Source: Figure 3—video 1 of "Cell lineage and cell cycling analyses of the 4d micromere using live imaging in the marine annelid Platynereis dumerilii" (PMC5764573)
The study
The authors inject fluorescent reporter mRNAs into embryos of a marine worm and film them by confocal microscopy, following the descendants of one embryonic cell, 4d, and their cell cycles.

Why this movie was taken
It is the main annotated recording (Sample A) used for lineage tracing. An opening drawing shows injection into the D quadrant, the source of 4d, at the four-cell stage; uninjected regions appear dark. Red: HistoneH2A-mCherry, nuclei. Green: EGFP-caax, cell membranes, and mVenus-Cdt1(aa1-147), a nuclear cell cycle reporter that is high in G1, lost during S, returns in late G2 and spreads through the cell in mitosis. Nuclei with both look yellow to orange. Single view, 3D projections, postero-lateral, dorsal up, agarose-mounted. Imaged about every 10 min for about 12 h from 8 h post-fertilization, warmer than the usual 18°C. Labels are added by the authors; the last frame outlines chaetal sacs (bristle pockets). Scale bar 20 µm.

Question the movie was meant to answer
How do cells descended from the D quadrant divide, move and cycle as the embryo becomes a larva?

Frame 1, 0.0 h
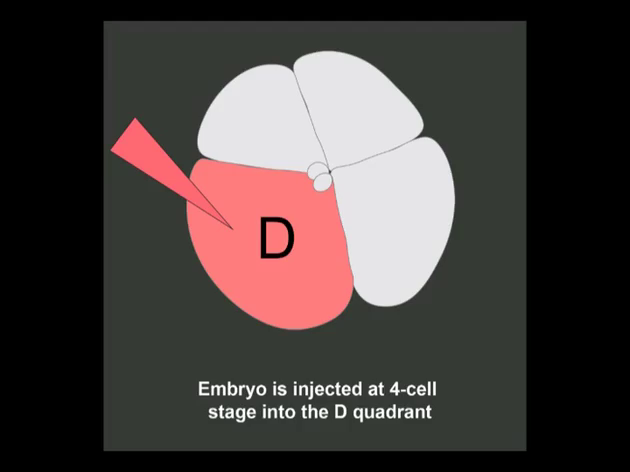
The four-cell *Platynereis* embryo already has unequal quadrants, and this drawing, not yet a live embryo, shows D as the largest cell, with two small polar bodies marking the animal pole where the four cells meet. In spiralians like this worm, the first two cleavages are unequal and give D most of the yolk-free cytoplasm and probably fate determinants. Later spiral divisions produce 2d, the source of most trunk ectoderm, and 4d, which splits into left and right stem-like cells that build the mesodermal bands and also yield the primordial germ cells.

Because mRNA injected into D stays within its descendants, only that clone should translate the reporters, leaving A, B and C derivatives dark. D also makes ectoderm and endoderm, so 4d's progeny must be identified by position and ancestry. Histone-mCherry will report chromatin and mitosis, EGFP-caax the cell outlines. The Cdt1 fragment follows the cycle, probably because it keeps the sequence through which replicating cells destroy Cdt1 in S phase, preventing DNA from being licensed twice.

No division or movement is visible yet; the drawing records only the founder state, hours before filming starts at 8 h. The experiment asks how this one quadrant's descendants time their divisions and arrange themselves into a larval trunk.

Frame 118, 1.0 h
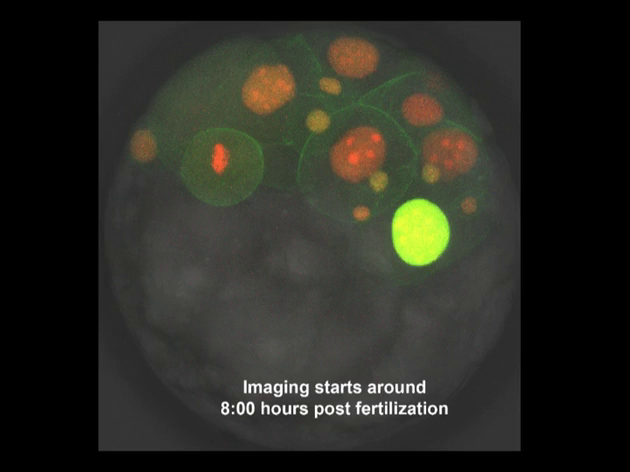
By about 8 h after fertilization, the D quadrant has become a clone of unequal cells cycling out of step. One rounded cell is in metaphase: its histone-marked chromosomes form a compact plate, while Cdt1 fills the cytoplasm, as expected once the nuclear envelope breaks down. Its neighbours remain in interphase. Several large nuclei carry little Cdt1, which suggests S phase, when the reporter is destroyed; the bright histone foci in some are probably compact heterochromatin.

One large nucleus beside the yolk-rich region has accumulated far more Cdt1, placing it in G1 or late G2, which a single frame cannot separate. It may belong to the macromere 4D, given its position, but ancestry is unproven. The much smaller nuclei probably belong to small daughters of unequal spiral divisions.

The unlabelled yolky territory supports confinement of the mRNA to D's progeny. The intervening divisions were not filmed, so 4d's descendants cannot yet be identified.

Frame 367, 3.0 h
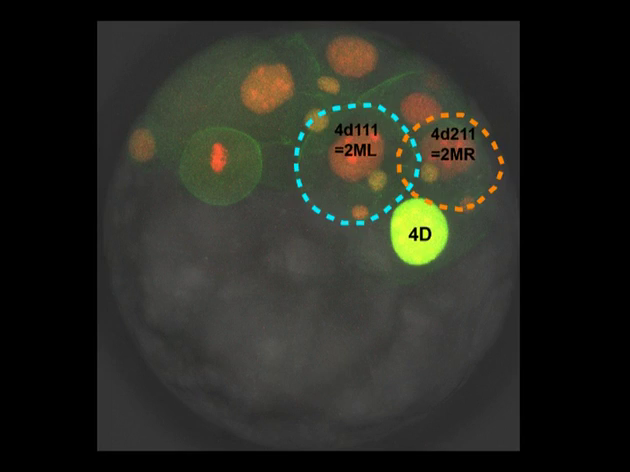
The D clone is seen at the same moment as before: the metaphase cell keeps an identical chromosome plate and no nucleus changes, so the recording is almost certainly paused for annotation and the labelled two hours are not embryonic time.

The labels now identify 4d's descendants and confirm 4D. The left and right mesodermal stem cells are 2ML (4d111) and 2MR (4d211). By these names, 4d split into left and right halves before filming, and each half then divided twice. Two small nuclei lie in or near each outlined M cell, matching two highly unequal divisions per side. They are probably the small sisters, proposed elsewhere as germline precursors (PMC3348064), but they are unlabelled here.

Both M cells have large nuclei, bright histone foci and little Cdt1. They are therefore probably in S phase, or in G2 before the reporter returns, and in step with each other. 4D, 4d's large sister, retains abundant Cdt1, so these sister lineages already cycle differently.

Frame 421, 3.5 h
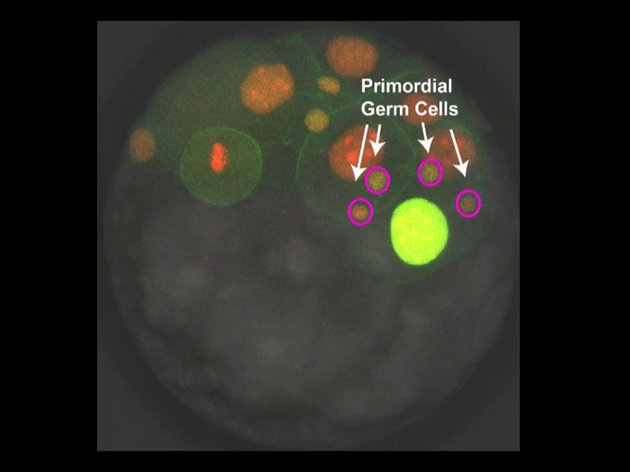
The embryo has already set its presumptive germline apart from trunk mesoderm. The authors now mark as primordial germ cells the four tiny nuclei I suspected, two per side beside the M cells and 4D. Their number fits the lineage names: 4d12 and 4d112 on the left, 4d22 and 4d212 on the right, all born before filming. Each M cell probably placed its spindle off-centre, keeping most of the cytoplasm for further stem-like divisions while budding off a small sister. In other work on *Platynereis*, these cells inherit germline factors such as Vasa and stop dividing early.

Within each pair, the nucleus nearer the large M nucleus shows more Cdt1 than its partner. The two may differ in birth order or cycle phase, though depth could also dim the signal, and a still cannot show arrest.

The embryo itself has not advanced: the unchanged metaphase plate shows that the movie is still paused. Continued quiescence would appear as these four persisting undivided.

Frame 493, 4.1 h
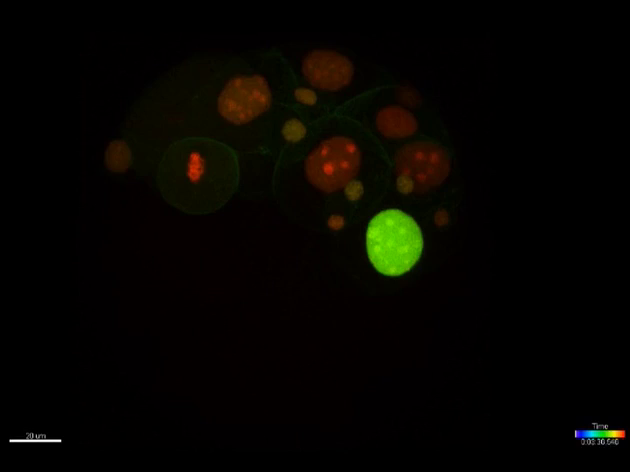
The embryo has hardly advanced: the clone is still in its opening state, and the clock, which reads about 3.5 minutes, suggests the live recording is only now starting. The metaphase cell still holds its chromosomes in a plate, so sister chromatids have not separated, and no other cell has divided.

With the annotations gone and the display less saturated, 4D's nucleus resolves into several histone-rich foci within abundant Cdt1. Both M nuclei carry similar foci with little Cdt1. This chromatin clustering therefore occurs in cells at different cycle phases and cannot by itself indicate S phase; low Cdt1 only narrows the M cells to S phase or to G2 before the reporter returns.

All four germ-cell nuclei persist. In the left pair, the outer nucleus keeps strong histone signal but has less Cdt1 than its partner. Because depth should dim both reporters, this favours a real difference in cycle state or age over my earlier alternative of depth alone.

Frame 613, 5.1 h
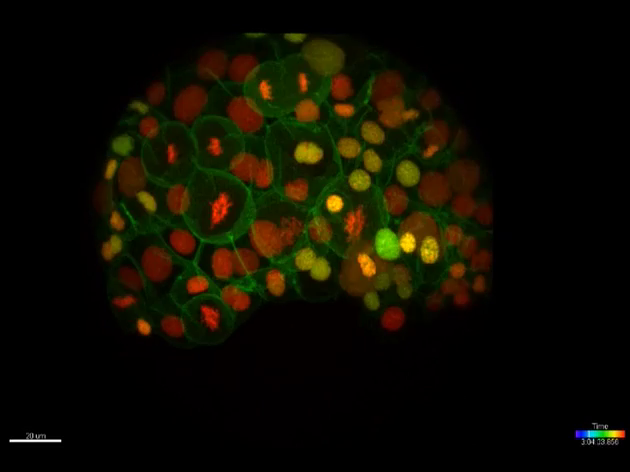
The D clone is proliferating rapidly and out of step: over about three clock hours it has grown from roughly 15 visible nuclei to many dozens. Chromosome plates share the field with interphase nuclei, one large dorsal cell is in anaphase, and most nuclei are smaller, as expected when cleavage outpaces growth.

The two M cells act as stem cells dividing in step. Both are in mitosis at 12 and again near 43 clock minutes, each time adding a small nucleus per side beside the germ cells, then rebuilding large, low-Cdt1 nuclei within about nine minutes. They were therefore close to mitosis when filming began, and a cycle of roughly 30 minutes probably leaves the reporter little time to build up. 4D stayed Cdt1-rich until about 1.9 h, then entered mitosis near 2.0 h as Cdt1 flooded its cytoplasm. It seems to divide unequally, into a large, lobed nucleus and a small one at the yolk edge, both low in Cdt1 by 2.5 h. With no earlier Cdt1 loss, late G2 is favoured over G1.

In the authors' tracing of this recording, the four germ cells stay undivided while their group narrows from about 42 to 18 µm. A few other small nuclei keep high Cdt1, probably prolonging G1 or G2. The clone has spread down both flanks around unlabelled yolky territory, probably through division and epiboly.

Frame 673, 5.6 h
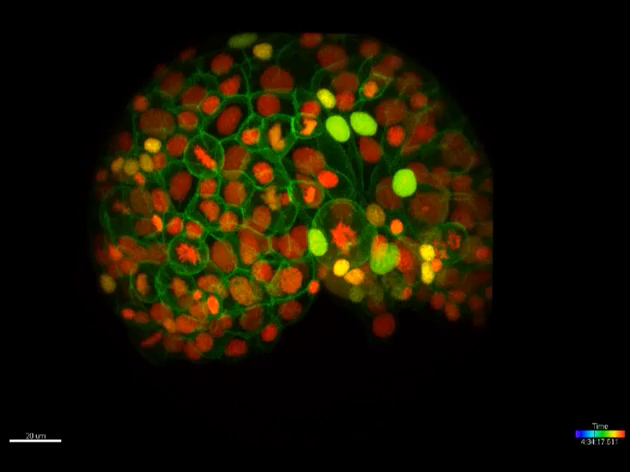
The clone is splitting into cells that keep cycling and a minority that seem to be leaving the cycle. Over these 90 clock minutes, several cells near the dorsal midline, along the right flank and at the yolk edge accumulate Cdt1 steadily without dividing, until it outshines their histone signal. Uninterrupted build-up favours prolonged G1 over the G2 alternative I left open, probably an early step toward differentiation, though their fates are unknown.

Around them, cells repeatedly round into metaphase, separate chromosomes and flatten back. Their daughters soon have low-Cdt1 nuclei, consistent with a short G1. On the left flank these divisions produce a tighter sheet of smaller cells.

At the yolk edge, the four germ cells located by the authors' tracing stay undivided in a group about 18 µm across. Their nuclei keep a faint, roughly equal histone and Cdt1 signal, consistent with early arrest; in other work they take up no EdU supplied after 8 h (PMC3348064). Just dorsal to them lie four brighter Cdt1-rich nuclei, two per side, of unresolved ancestry. A very large cell beside the left bright pair is now in mitosis; the tracing places it in the left M lineage, and its size suggests it is the M stem cell itself.

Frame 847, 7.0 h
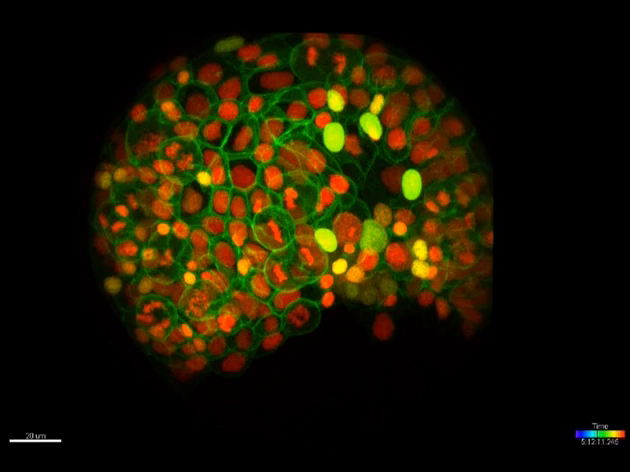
The embryo's posterior end is taking shape around cells that have stopped dividing, while the flanks keep multiplying. The authors mark the future anus where stretched cells' membranes converge, and the Cdt1-rich cells I could not assign now prove to border it. These stay undivided, supporting a prolonged G1; probably they are early hindgut-opening or pygidial cells.

The large left M-lineage cell leaves mitosis quickly: about nine clock minutes after its chromosomes condensed a compact nucleus has re-formed, and by about 5 h a large, low-Cdt1 nucleus occupies its place, consistent with prompt S-phase entry. On the adjacent left flank, rounded cells cluster in mitosis, one apparently in anaphase. The four traced germ cells remain undivided as faint nuclei at the yolk edge, below brighter Cdt1-rich neighbours.

The authors' arrows show flank cells moving toward the ventral midline. So far the left sheet has advanced only slightly around the yolk and the gap remains wide. Division supplies cells for this closure, but the frames cannot show whether crowding or active migration drives it. The recording was paused for most of the labelled interval.

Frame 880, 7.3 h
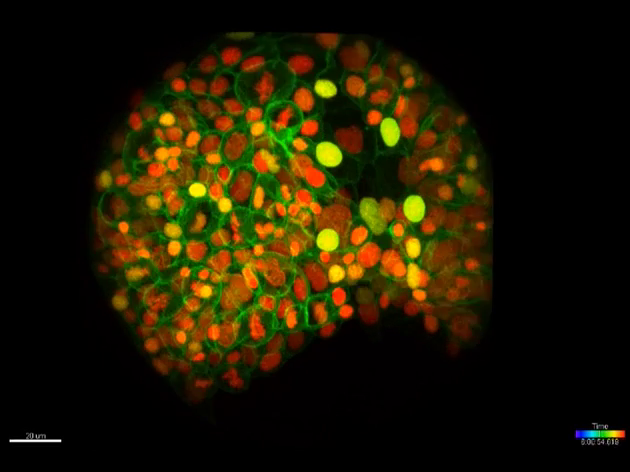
The flank tissue keeps dividing while the region around the future anus spreads with little division. Over about 49 clock minutes, the mitotic cells clustered on the left flank leave metaphase and others replace them. Near the left sheet's yolk edge, one cell forms a plate that is followed about 12 minutes later by two separated chromosome masses, consistent with anaphase or early telophase. Interphase nuclei there become smaller and more crowded, and the sheet's lower edge edges farther over the yolk, though the ventral gap remains wide.

The Cdt1-rich cells around the anus stay undivided, further supporting prolonged G1. The two flanking the dorsal midline move apart, from roughly 15 to 25 µm, as large, Cdt1-poor nuclei come to occupy the widening space. Cell spreading or tension from the flanks could cause this; the frames cannot distinguish them.

More small flank nuclei now retain Cdt1, perhaps an early sign of lengthening G1. In the authors' tracing, the four germ cells remain undivided at the yolk edge below the anus, in a group about 16 µm across.

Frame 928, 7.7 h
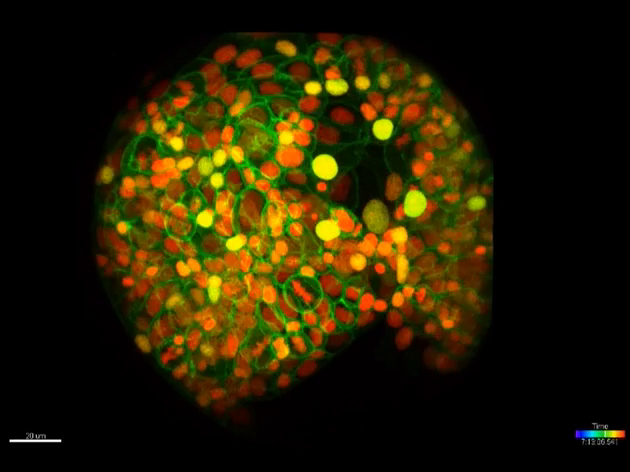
The trunk flanks keep dividing over these 73 clock minutes, but more of their cells now hold Cdt1. On the left flank, two small Cdt1-rich nuclei stay undivided throughout and others brighten around them. Similar nuclei also appear dorsally, so G1 is probably lengthening, though late G2 remains possible for the newest ones.

Large Cdt1-poor cells still cycle quickly. One beside the anal Cdt1-rich cells forms a metaphase plate and has an interphase nucleus in its place about nine minutes later, so I understated division there; the authors' tracing places this cell in the left M lineage, which is therefore still proliferating. Other large cells form plates in succession near the left yolk edge. They do not clearly coincide with traced M descendants, so they may be ectodermal.

The dorsal Cdt1-rich pair has almost stopped separating, staying near 25 µm apart, while the two on the left of the anus draw closer together. Both flanks extend farther over the yolk, narrowing the ventral gap. The four traced germ cells persist undivided, about 18 µm across, but are harder to see among brighter nuclei.

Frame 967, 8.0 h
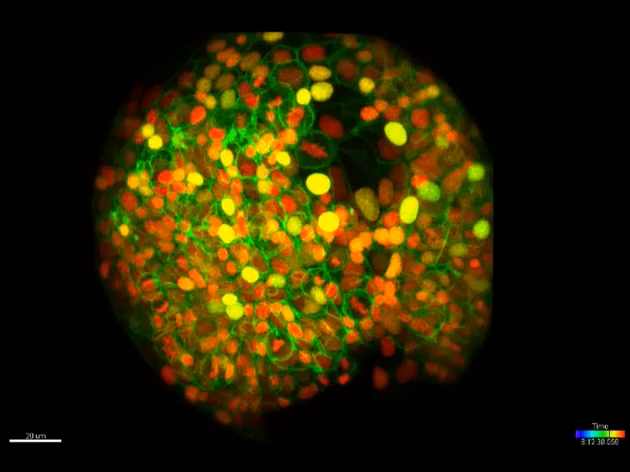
The flanks are closing ventrally while more of their cells slow their cycles. Over about 59 clock minutes, the edge of the tissue below the anal region advances roughly 15 µm and nuclei fill the top of the ventral notch, so the two sides are meeting there first. Continued divisions supply cells, but migration or convergence could equally move the sheet.

On the left flank, Cdt1-rich nuclei persist and now form a loose dorsoventral file; others brighten on the right flank. Lengthened G1 suits the persistent ones, and the file may foreshadow chaetal sacs, though nothing here proves that fate. Large Cdt1-poor cells nearby keep entering metaphase, including one dorsal to the left anal cells, so growth and cycle slowing coexist.

The Cdt1-rich anal cells still do not divide, but they rearrange. The dorsal pair, which I said had almost stopped separating, widens to about 35 µm in projection, while the two left cells close to 15 µm. Nuclei on the right side elongate, perhaps under tension. The authors' tracing follows the four germ cells, still undivided, as they shift about 6 µm dorsally toward the anus.

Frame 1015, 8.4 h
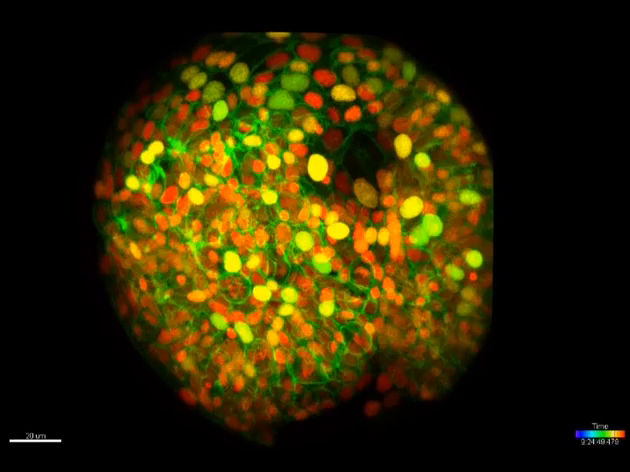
The embryo's rear is drawing together around the future anus while Cdt1 accumulates in more cells. Over about 72 clock minutes, large Cdt1-poor nuclei come to border the dark anal area, and its open part shrinks. The metaphase cell beside the left anal cell loses its plate, and soon afterwards separated chromosome masses appear close by, so local division helps fill the space. The anal Cdt1-rich cells still do not divide; the left pair parts from 15 to about 25 µm, so its earlier approach was not steady convergence.

Below the anus, small nuclei line up in a narrow dorsoventral column, probably where tissue converges on the ventral midline. In the authors' tracing the four germ cells lie beside this column, undivided and gathered within about 12 µm. The notch below becomes shallower, as if closure is progressing ventrally.

Cdt1 also rises in large dorsal nuclei and in a left-flank group nearer the midline. Some of these dorsal and right-flank nuclei carry little histone signal. Prolonged G1 and early differentiation fit, though late G2 is possible for the newest.

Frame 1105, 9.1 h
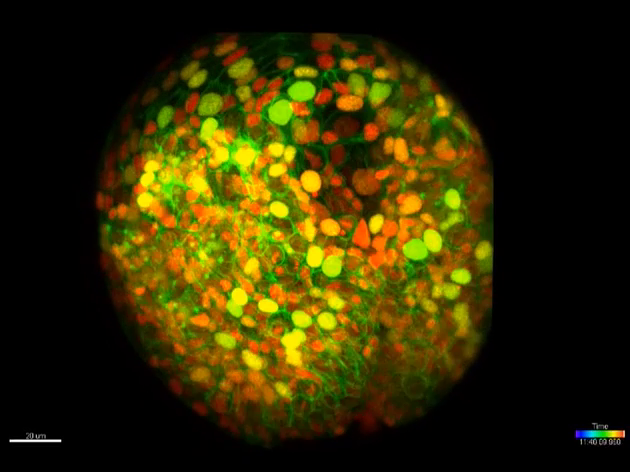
The embryo's flanks are coming together ventrally while cell-cycle states diverge around the anus. Over about 135 clock minutes the ventral notch almost disappears in projection as the flanks meet below the anus, and nuclei crowd further into the anal area. The small nuclei that stood in a column below it bunch into a compact cluster, probably as tissue converges on the midline. The authors' tracing places the four germ cells, still undivided, within or beside this cluster, so left and right germline precursors now form one midline group.

The anal cells' Cdt1 falls by about a tenth to a third on both sides, while their histone signal stays strong and no division is visible; two large dorsal nuclei brighten and nearby right-side nuclei stay Cdt1-rich. Reporter-wide fading is therefore unlikely. Late S-phase entry is possible, so my reading of these cells as leaving the cycle becomes less secure, but the slow decline could also reflect reduced reporter production.

On the upper left flank, Cdt1-rich nuclei gather around increasingly dense EGFP-caax membranes. These clusters are probably forming chaetal sacs, with constricted or infolded cells packing membrane together. Nearer the ventral midline, a few large rounded cells still condense their chromosomes, so proliferation continues there.

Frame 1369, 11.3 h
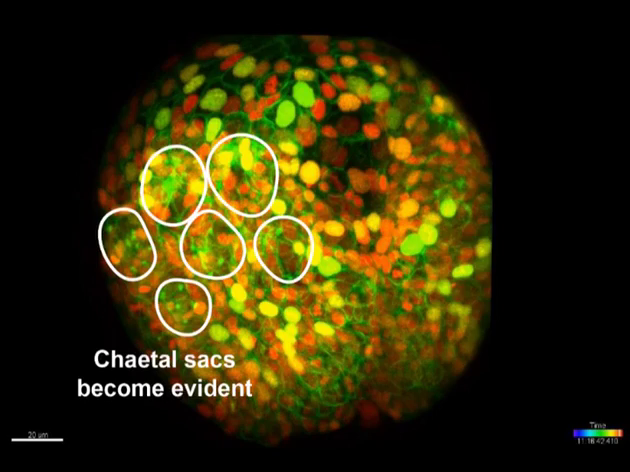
The left trunk flank is now patterned into repeated chaetal sac primordia. The authors outline six, matching the number known for one side of this larva: a dorsal and a ventral sac in each of three bristle-bearing segments, formed as ectodermal pockets (PMC5356439). The outlines confirm my chaetal-sac reading of the upper left flank, where Cdt1-rich nuclei surround dense EGFP-caax membrane. The other sacs show small membrane foci among mostly Cdt1-poor nuclei, so high Cdt1 is not a general sac marker. The foci may be narrowed cell ends gathering where a chaetoblast, the bristle-secreting cell, will work. No bristles are visible, and many Cdt1-rich nuclei lie outside the sacs, toward the ventral midline.

The authors mark the ventral midline below the anus as starting to zip up. Closure has therefore begun but is not complete, and it is probably spreading ventrally from the anus.

The clock reads 11:16, and the image held for annotation matches the embryo roughly 25 minutes before the previous frame. Small differences are therefore not later development.

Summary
The D clone builds the posterior trunk by combining fast division, selective cell-cycle slowing and tissue movement. Times are movie-clock hours, starting about 8 h after fertilization. At the start, about 15 nuclei were visible. Both M cells had little Cdt1 and were in mitosis minutes later, dividing together at 0.2 and 0.7 h and each adding a small daughter beside the germ cells. 4D was Cdt1-rich until about 1.9 h, then appeared to divide unequally, favouring late G2. Four small germ-cell nuclei, born before filming, flanked 4D.

By 3 h the clone held many dozens of smaller, unsynchronized nuclei. Between 3 and 5 h, cells around the future anus accumulated Cdt1 without dividing, probably in prolonged G1, while the flanks kept dividing. From 5 to 8 h the flanks spread over the yolk and more of their nuclei retained Cdt1. Between 8 and 11.7 h the anal area narrowed, Cdt1 fell in the anal cells, and the ventral notch nearly closed in projection as the midline began to zip up. By 11.3 h six chaetal sac primordia had appeared on the left flank. Division supplied cells, but what drove the movements is unresolved.

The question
The movie answers much of it when read with the authors' tracings of the same recording. D descendants first divide rapidly and asynchronously overall, although the two M cells keep step; daughters quickly become Cdt1-poor, consistent with short G1. Later, increasing numbers hold Cdt1, probably as G1 lengthens, while neighbours still divide. In the tracings the left M lineage grows from one nucleus to nearly 90 and fills much of the left flank, while the four germ cells never divide: they converge from about 42 to 18 µm in the first three hours, then shift toward the anus and form one midline group. The frame labelled 3.5 h, paused at the start of recording, identifies the germ cells; that labelled 7.0 h shows dividing flanks beside Cdt1-rich anal cells; 8.0 h shows wider Cdt1 retention and narrowing of the ventral gap; 11.3 h shows chaetal sacs and beginning closure. Crowding, one view and all-D labelling would prevent following 4d's descendants from this movie alone.

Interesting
1. The anal Cdt1-rich cells stay undivided for hours, then lose Cdt1 without visible mitosis while nearby nuclei remain Cdt1-rich. A similar rise and fall appears in the authors' Sample B. The cells may be re-entering S phase, endocycling or making less reporter. I am confident of the pattern, not the cause. EdU pulses, DNA-content measurements and a PCNA reporter would separate these.

2. 4D stays Cdt1-rich for about 1.9 h while both M cells, cycling roughly every half hour, never accumulate much Cdt1. Samples B and C also start with a Cdt1-rich 4D that enters mitosis near 2 h, so the difference is reproducible. Sister lineages may inherit different G2 control, such as delayed Cdk1 activation in 4D. PCNA imaging and Cdc25 or Wee1 perturbation would test it.

3. The two upper sacs nearest the dorsal side contain more Cdt1-rich nuclei and denser membrane than the others: bright signal fills about half of each, against a third or less elsewhere. They could be maturing earlier, or dorsal and ventral sacs could differ in cycle control. Confidence is low to moderate because depth and view vary. Imaging several embryos from the side, with EdU and a chaetoblast marker, would test timing.

